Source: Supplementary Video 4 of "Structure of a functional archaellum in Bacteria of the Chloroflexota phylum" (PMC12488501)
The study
Litorilinea aerophila is a thermophilic, filamentous bacterium of the phylum Chloroflexota, earlier described as nonmotile. Its genome carries a cluster of genes for the archaellum, the rotary motility filament known from Archaea. The authors ask whether the bacterium makes such a filament and what it does.

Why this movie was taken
It is one of seven time-lapse movies of live cells, all with the same short caption, so what sets this one apart is not stated. By the methods, cells from semi-solid agar (motility) plates were put in filtered marine broth, shaken for 90 min at 55 °C, diluted and filmed in a dish on an inverted phase contrast microscope (100x oil objective) preheated to 55 °C. There is no fluorescent marker; cells look dark with a bright halo. Thin coloured lines are most likely automated TrackMate tracks; the colour code is not given. One panel. Scale bar 10 µm. No clock is printed; the methods give 0.051 s between frames for analysis, and export at 30 frames per second.

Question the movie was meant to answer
Do the cells move in liquid, and if so, how?

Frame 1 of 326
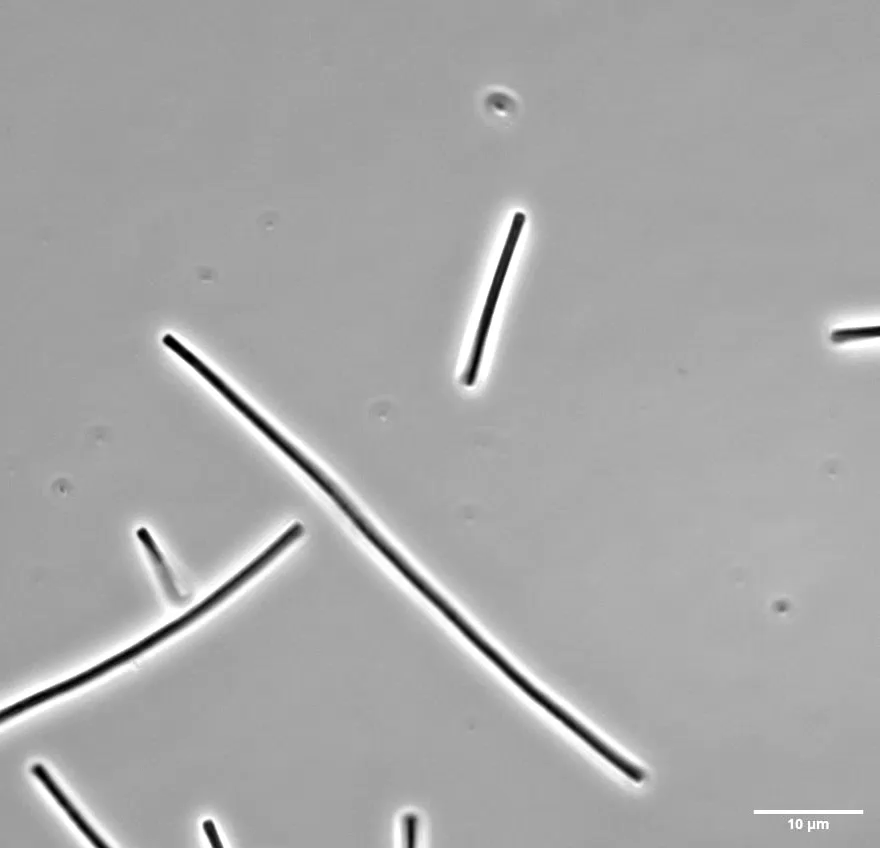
*Litorilinea aerophila* grows as chains of cells joined end to end, and here it lies as separate filaments of very different lengths in marine broth at 55 °C. One complete filament is roughly 60 µm long, another about 16 µm and a small piece about 7 µm, all around 1 µm wide; phase contrast does not resolve the septa between cells. The longer ones bend gently, so the chains are somewhat flexible. The smallest piece is sharp at one end and fades at the other, so it probably tilts out of the focal plane and is not lying flat on the glass.

The genome encodes an archaellum, which in Archaea is a type IV pilus-like filament rotated by an ATP-driven motor, unlike the ion-driven bacterial flagellum. Such a filament is only about 10 nm thick, so any here would be invisible, and its action must be inferred from how the bodies move. Over about 17 s, the test is whether filaments travel persistently, and independently of each other. Shared drift would mean flow, small random jitter would mean Brownian motion, and slow surface-bound travel would suggest gliding or twitching.

A single frame cannot show whether any filament is swimming, and no tracks are drawn yet.

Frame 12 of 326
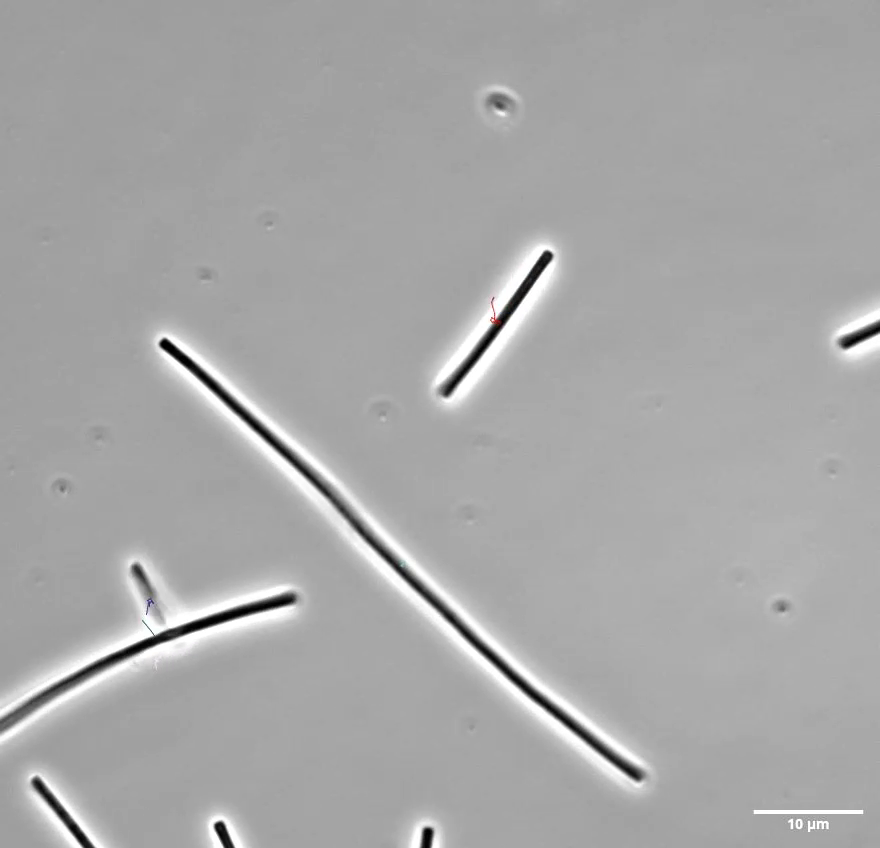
Some filaments are now clearly moving under their own power. In the first 0.25 s the 16 µm filament advances roughly 2 µm, mostly along its axis, near 8 µm/s, then stops abruptly and pivots about its middle, turning some 20° in all. Both steps are several times what Brownian motion should give a chain this long. At this scale viscosity leaves almost no coasting, so the halt means net thrust vanished; perhaps rotation reversed, or forces at the two poles opposed each other. Its slight bow, about 0.3 µm deep, flips to the other side during the run and then holds through the halt. The body has probably rolled half a turn while driven and stopped rolling when thrust stopped, as counter-torque from a rotating filament would make it do.

The chain beside the small piece sweeps its free end sideways by about 6 µm and its bend reverses, while the tip leaves and regains focus, so it also moves in depth. The small piece swings in three dimensions. The 60 µm filament barely shifts. These differences argue against shared flow, and the speed against slow gliding or twitching; the still specks are no guide, as they are probably stuck to the glass. Rotating archaella fit, but remain an inference.

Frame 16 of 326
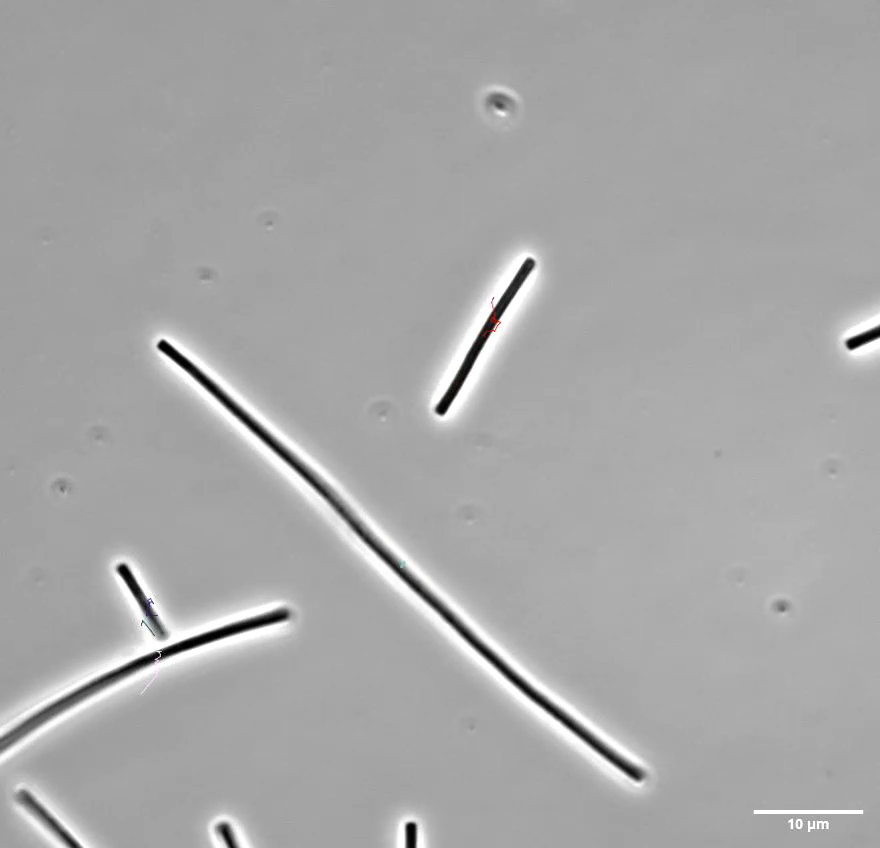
The 16 µm filament starts travelling again after its halt. In about 0.2 s it advances 1.6 µm largely along its axis, near 8 µm/s on average, and turns about 6°. The same pole leads as in the earlier run, but after the pivot its course has swung by some 40°. The halt therefore looks like a brief stall or opposing thrusts that reoriented the chain, not a lasting reversal. Its bow changes side three times in these four steps, so rolling seems to resume together with thrust.

The small piece levels from a tilt to nearly flat. Its lower end, which had crossed the neighbouring chain at another depth, comes into focus and clears it. That chain slides about 1.8 µm broadside, which thrust along its visible part would not produce; its hidden end may be swinging, or fluid may be pushing it.

One caution: three filaments shift in roughly the same direction and take a large step together, so some shared flow is possible. The 60 µm filament's near-stillness and the opposite movement of the chain at the far edge argue better for independent swimming.

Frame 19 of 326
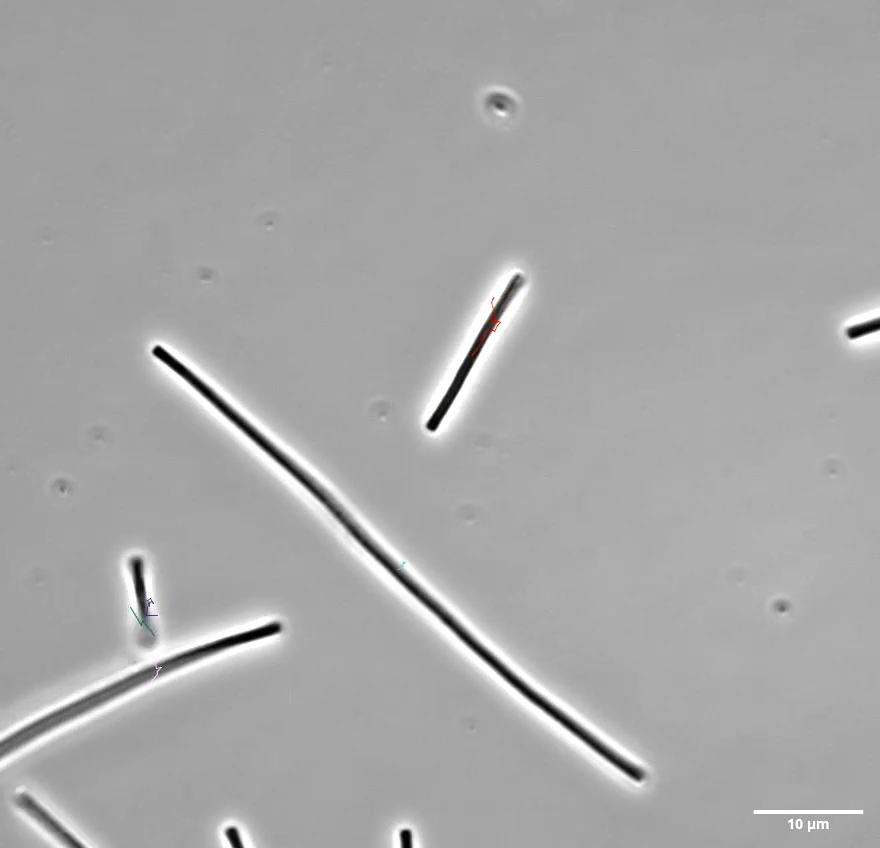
The 16 µm filament keeps swimming on its earlier heading and now wobbles as it goes. It gains about 1.7 µm in 0.15 s, near 11 µm/s and almost purely along its axis. In between, its body swings about 10° off line over two frames, snaps back in the third, and its trailing end drops out of focus, so the swing is partly in depth. Brownian rotation should turn a chain this long only about 1° per frame. Such a wobble is what a rotating filament pushing off-centre at a pole would probably cause, with the body counter-rotating; one swing is too little to give a rate.

The small piece turns steadily by about 20°, its lower end now leaving focus.

In the last step the curved chain and one end of the 60 µm filament shift roughly the way the swimmer heads, so shared flow may still contribute. However, the chain at the far edge moves oppositely about 1 µm, in the first step only, which favours independent propulsion.

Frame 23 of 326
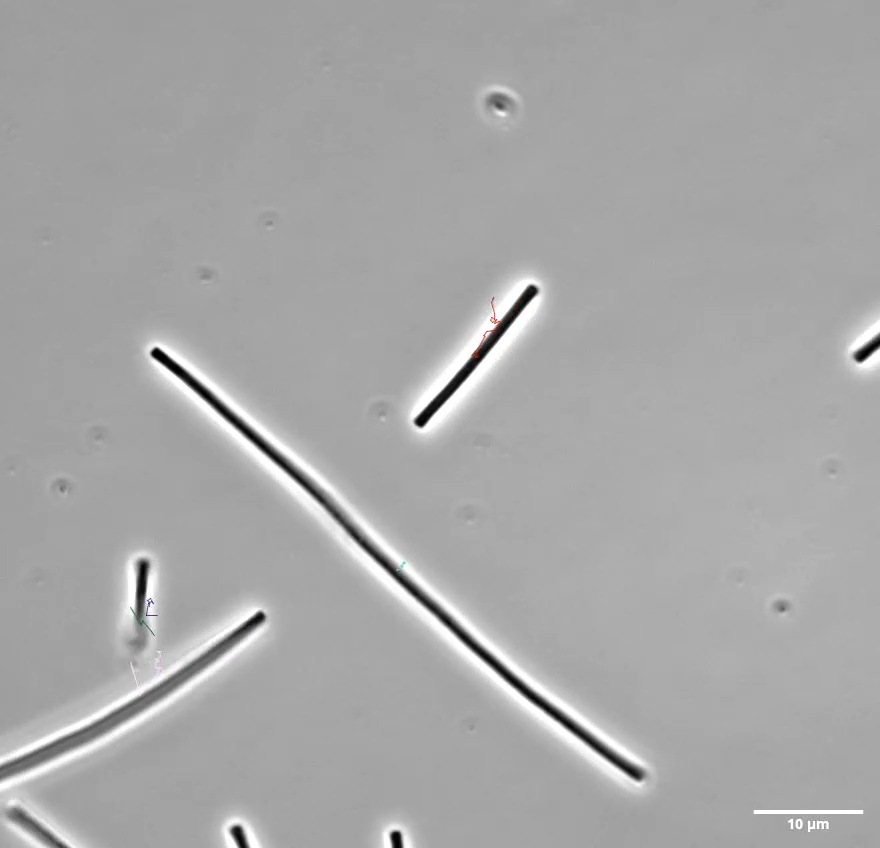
The 16 µm filament stops travelling and turns on the spot, repeating its earlier run, halt and pivot. Its midpoint moves only about 0.5 µm in 0.2 s, yet its poles swing oppositely through some 10°, always the same way, as the trailing pole returns to focus. That exceeds Brownian turning, so a sideways force at one pole, or opposed forces at both, probably acts while net axial thrust is near zero. Its slight bow flips once and then holds, so rolling again seems to stop with the halt.

The curved chain straightens, then bows the opposite way. It may flex, but a stiff, curved chain rolling half a turn about its long axis would look the same. Such rolling is what a rotating filament's counter-torque would cause, at roughly 2–3 turns per second if this is one half turn.

The small piece swings about 5° one way, then about 20° back, somewhat exaggerated by its tilt. The 60 µm filament hardly moves, and two chain ends nearby shift in opposite directions, which makes uniform flow less likely.

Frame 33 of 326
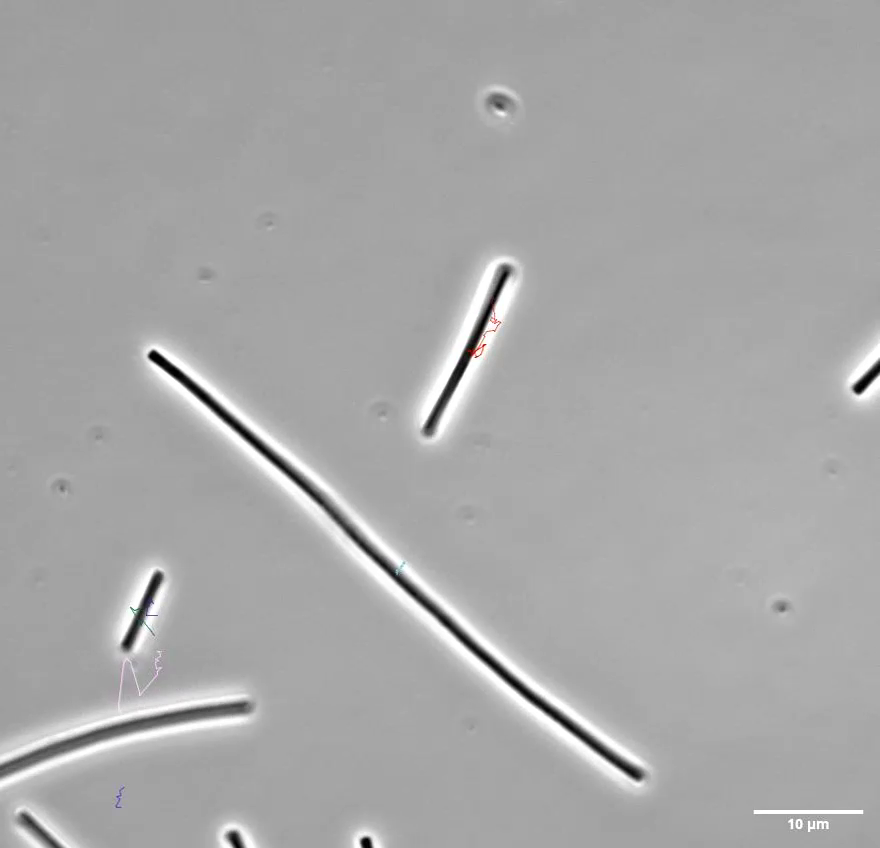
The 16 µm filament briefly swims backward. Without turning round, it moves about 1.4 µm along its axis in 0.15 s, near 9 µm/s, with its former trailing pole leading. It stalls for a frame, steps about 1 µm forward and partly sideways, then pivots on the spot, for roughly 15° overall. So the backward run is over almost at once. A reversed motor would explain it, as when haloarchaea back up by switching archaellar rotation (PMC2666748); so would a shift in balance between motors at the two poles. Its bow holds one side for most of the backward run, so no rolling is seen to go with it, and the cause stays open.

The curved chain's free tip sweeps about 8 µm sideways and its bow flips again. The tip blurs mid-sweep and sharpens by the end, as expected if a stiff, curved chain rolls half a turn through depth, so rolling looks likelier than flexing in one plane. This half turn takes about 0.5 s, longer than the last one.

The small piece levels into focus, then swings some 35° in 0.1 s, well above Brownian rotation, yet hardly travels. Chain ends at the edges move in different directions, again arguing against shared flow.

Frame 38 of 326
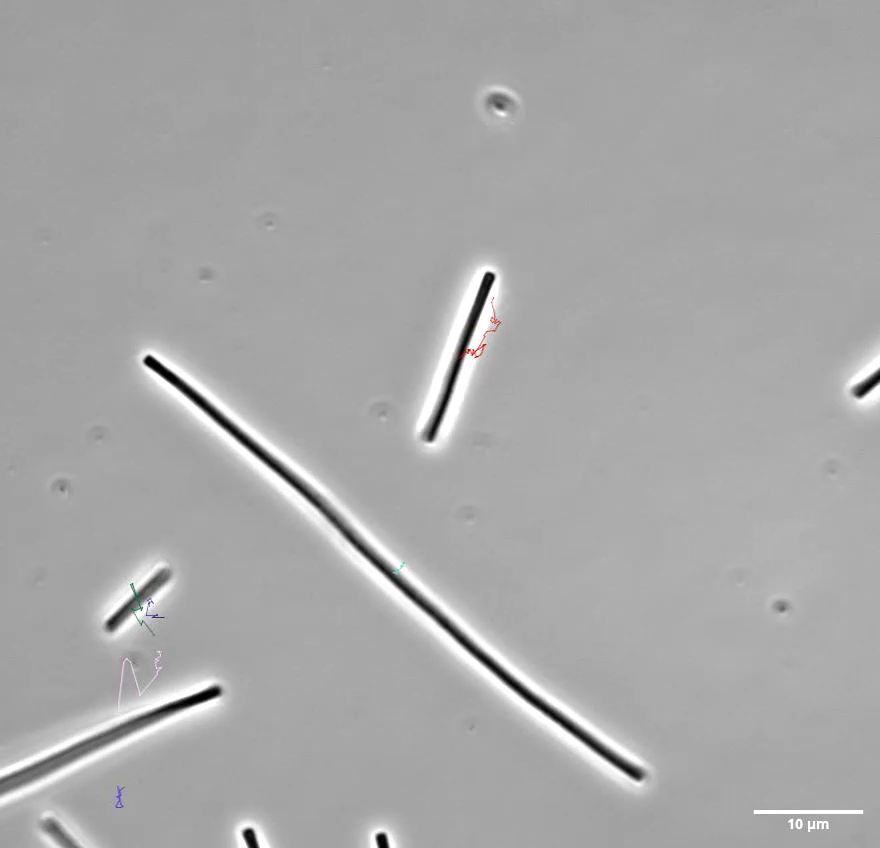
The 16 µm filament goes through another pivot, then thrust. For about 0.15 s its midpoint hardly moves while its body swings some 5–6°. It then slips slightly sideways and drives about 0.7 µm in the last frame step, mostly along its axis and back in its original direction, so the backward run did not last. Net thrust evidently changes sign within fractions of a second, through motor switching or competing poles.

The curved chain now looks nearly straight, its tip in focus while the rest blurs. This is expected if its bow has rolled about a quarter turn into depth, consistent with about 1 turn per second. Its tip also retreats steadily by about 3 µm, so it probably travels or swings as well as rolls.

The small piece turns about 22° unevenly, leaving focus along its whole length before partly returning. The 60 µm filament barely moves. Three chain ends at the lower edge shift the opposite way to the swimmer; two move almost equally, so local flow or a shared body remains possible there.

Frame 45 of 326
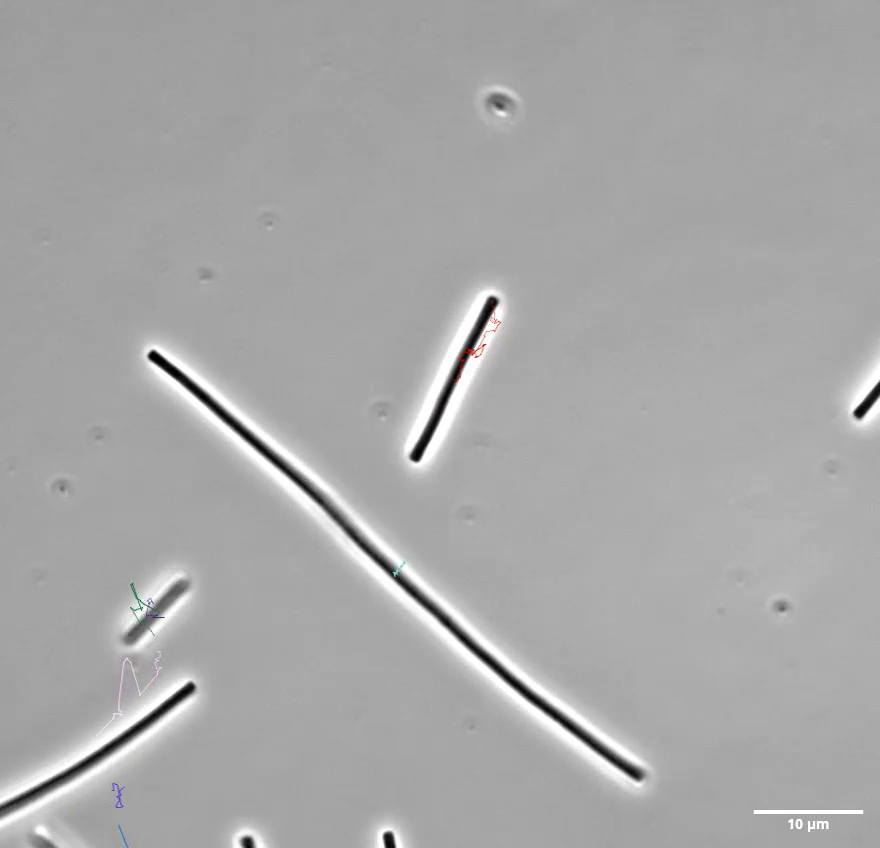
The 16 µm filament keeps alternating turning with thrust. For about 0.1 s it swings some 5° and partly back with little advance, then drives about 2 µm along its axis in 0.2 s in its original direction, peaking near 16 µm/s, before stalling and turning slightly again. Net thrust is therefore intermittent even without reversing.

The curved chain's blurred body comes into focus over about 0.25 s, revealing a clear bow where it had looked straight. That is the next quarter turn a rolling, stiff chain should show, still about 1 turn per second, although levelling of the chain would also sharpen it. Its tip retreats nearly 3 µm, then stops.

The small piece swings back and forth by 6–12° per frame, passes through focus and drifts 2 µm broadside, too far for diffusion and not along any thrust axis; its neighbour may be stirring it.

The far-edge chain jumps about 1.5 µm during the swimmer's burst and mostly returns in the next step. Some flow coupling is possible, but it moves broadside and the lower-edge chains do not join.

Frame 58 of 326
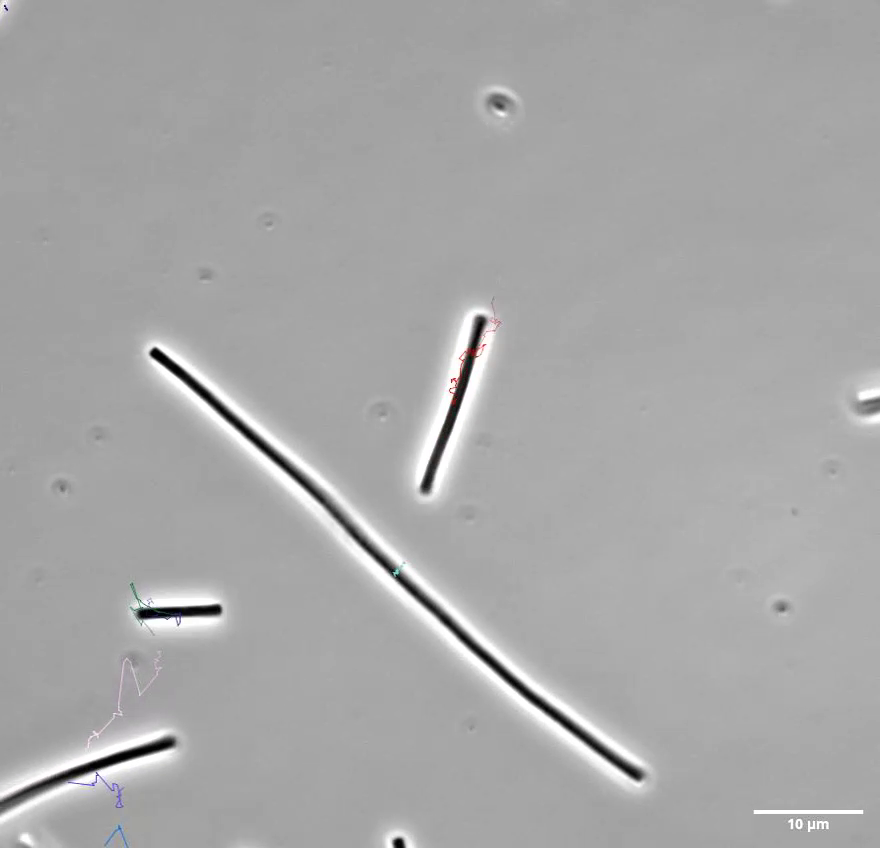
The small piece now swims. It swings about 30° in 0.1 s, then travels 2 µm mostly along its axis in 0.2–0.25 s, near 8–10 µm/s, with its blurred pole leading. It then swings about 23° and levels into focus, barely travelling. This turn and run resembles the 16 µm filament's behaviour, so a chain this short probably carries its own motor.

The 16 µm filament resumes its forward course slowly, averaging 3–4 µm/s, while turning 8° one way, then over 15° back. Its slight bow now changes side about every 0.1 s at constant depth. A stiff body rolling steadily at 5–6 turns per second would show this; thermal flexing would not be so regular. Such rolling is what counter-torque from a rotary motor predicts.

The curved chain's bow flips within about 0.3 s, its tip blurring midway, as expected of half a roll, and then holds for another 0.35 s, so its rolling is uneven. A motor that starts and stops would explain this, though neighbouring flow could contribute.

The 60 µm filament barely moves; its drag may exceed the available thrust, or it may be stuck to the glass.

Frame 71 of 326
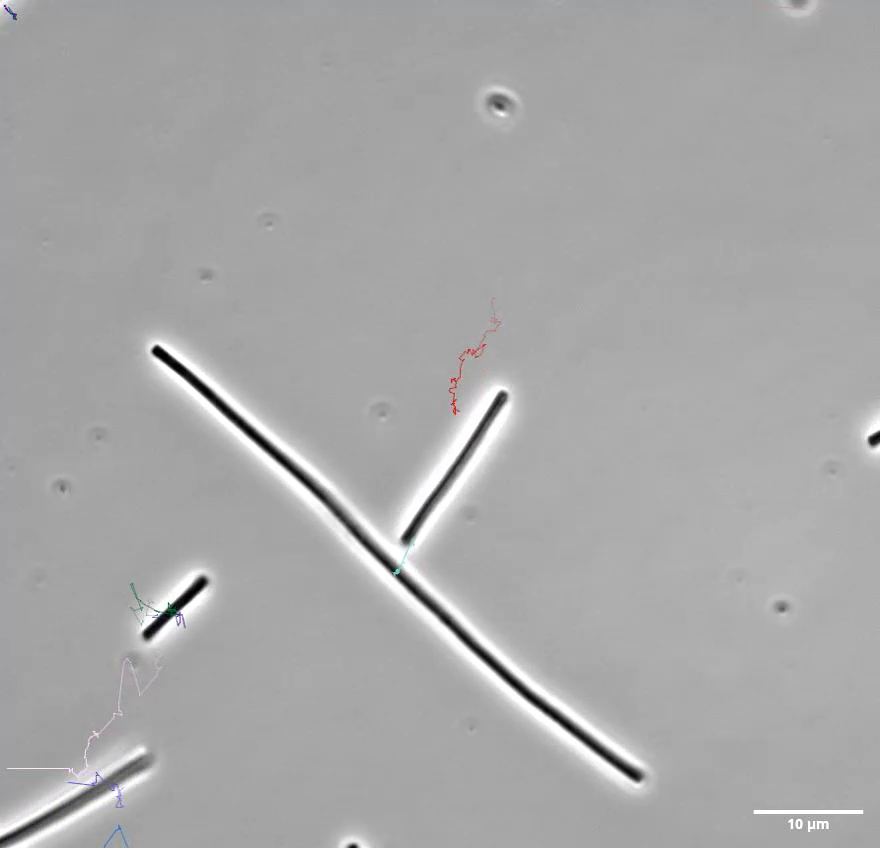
The 16 µm filament makes its fastest and longest run so far. For about 0.2 s its midpoint advances slowly while the body swings some 10°, then swings 10° back. It then travels about 4.3 µm in 0.3 s, near 14 µm/s and up to 20 µm/s over two frames, with the same pole leading and the body turning back to the side it first swung to. Thrust evidently persists for several tenths of a second. Its bow goes on changing side about every 0.1 s through swing and run, so the body probably keeps rolling at 5–6 turns per second while propelled. In the last 0.1 s it slips sideways and blurs, probably because it is tilting or rising near the 60 µm filament. That filament stays still, so the track segment joining the two is probably a tracking error.

The small piece loses and regains focus, turns about 37° within 0.2 s, then holds its new angle without net travel, another pivot without a run. The curved chain's bow fades as its body blurs, consistent with rolling, while its tip retreats. A chain at the lower edge moves nearly at right angles to the swimmer, again speaking against uniform flow.

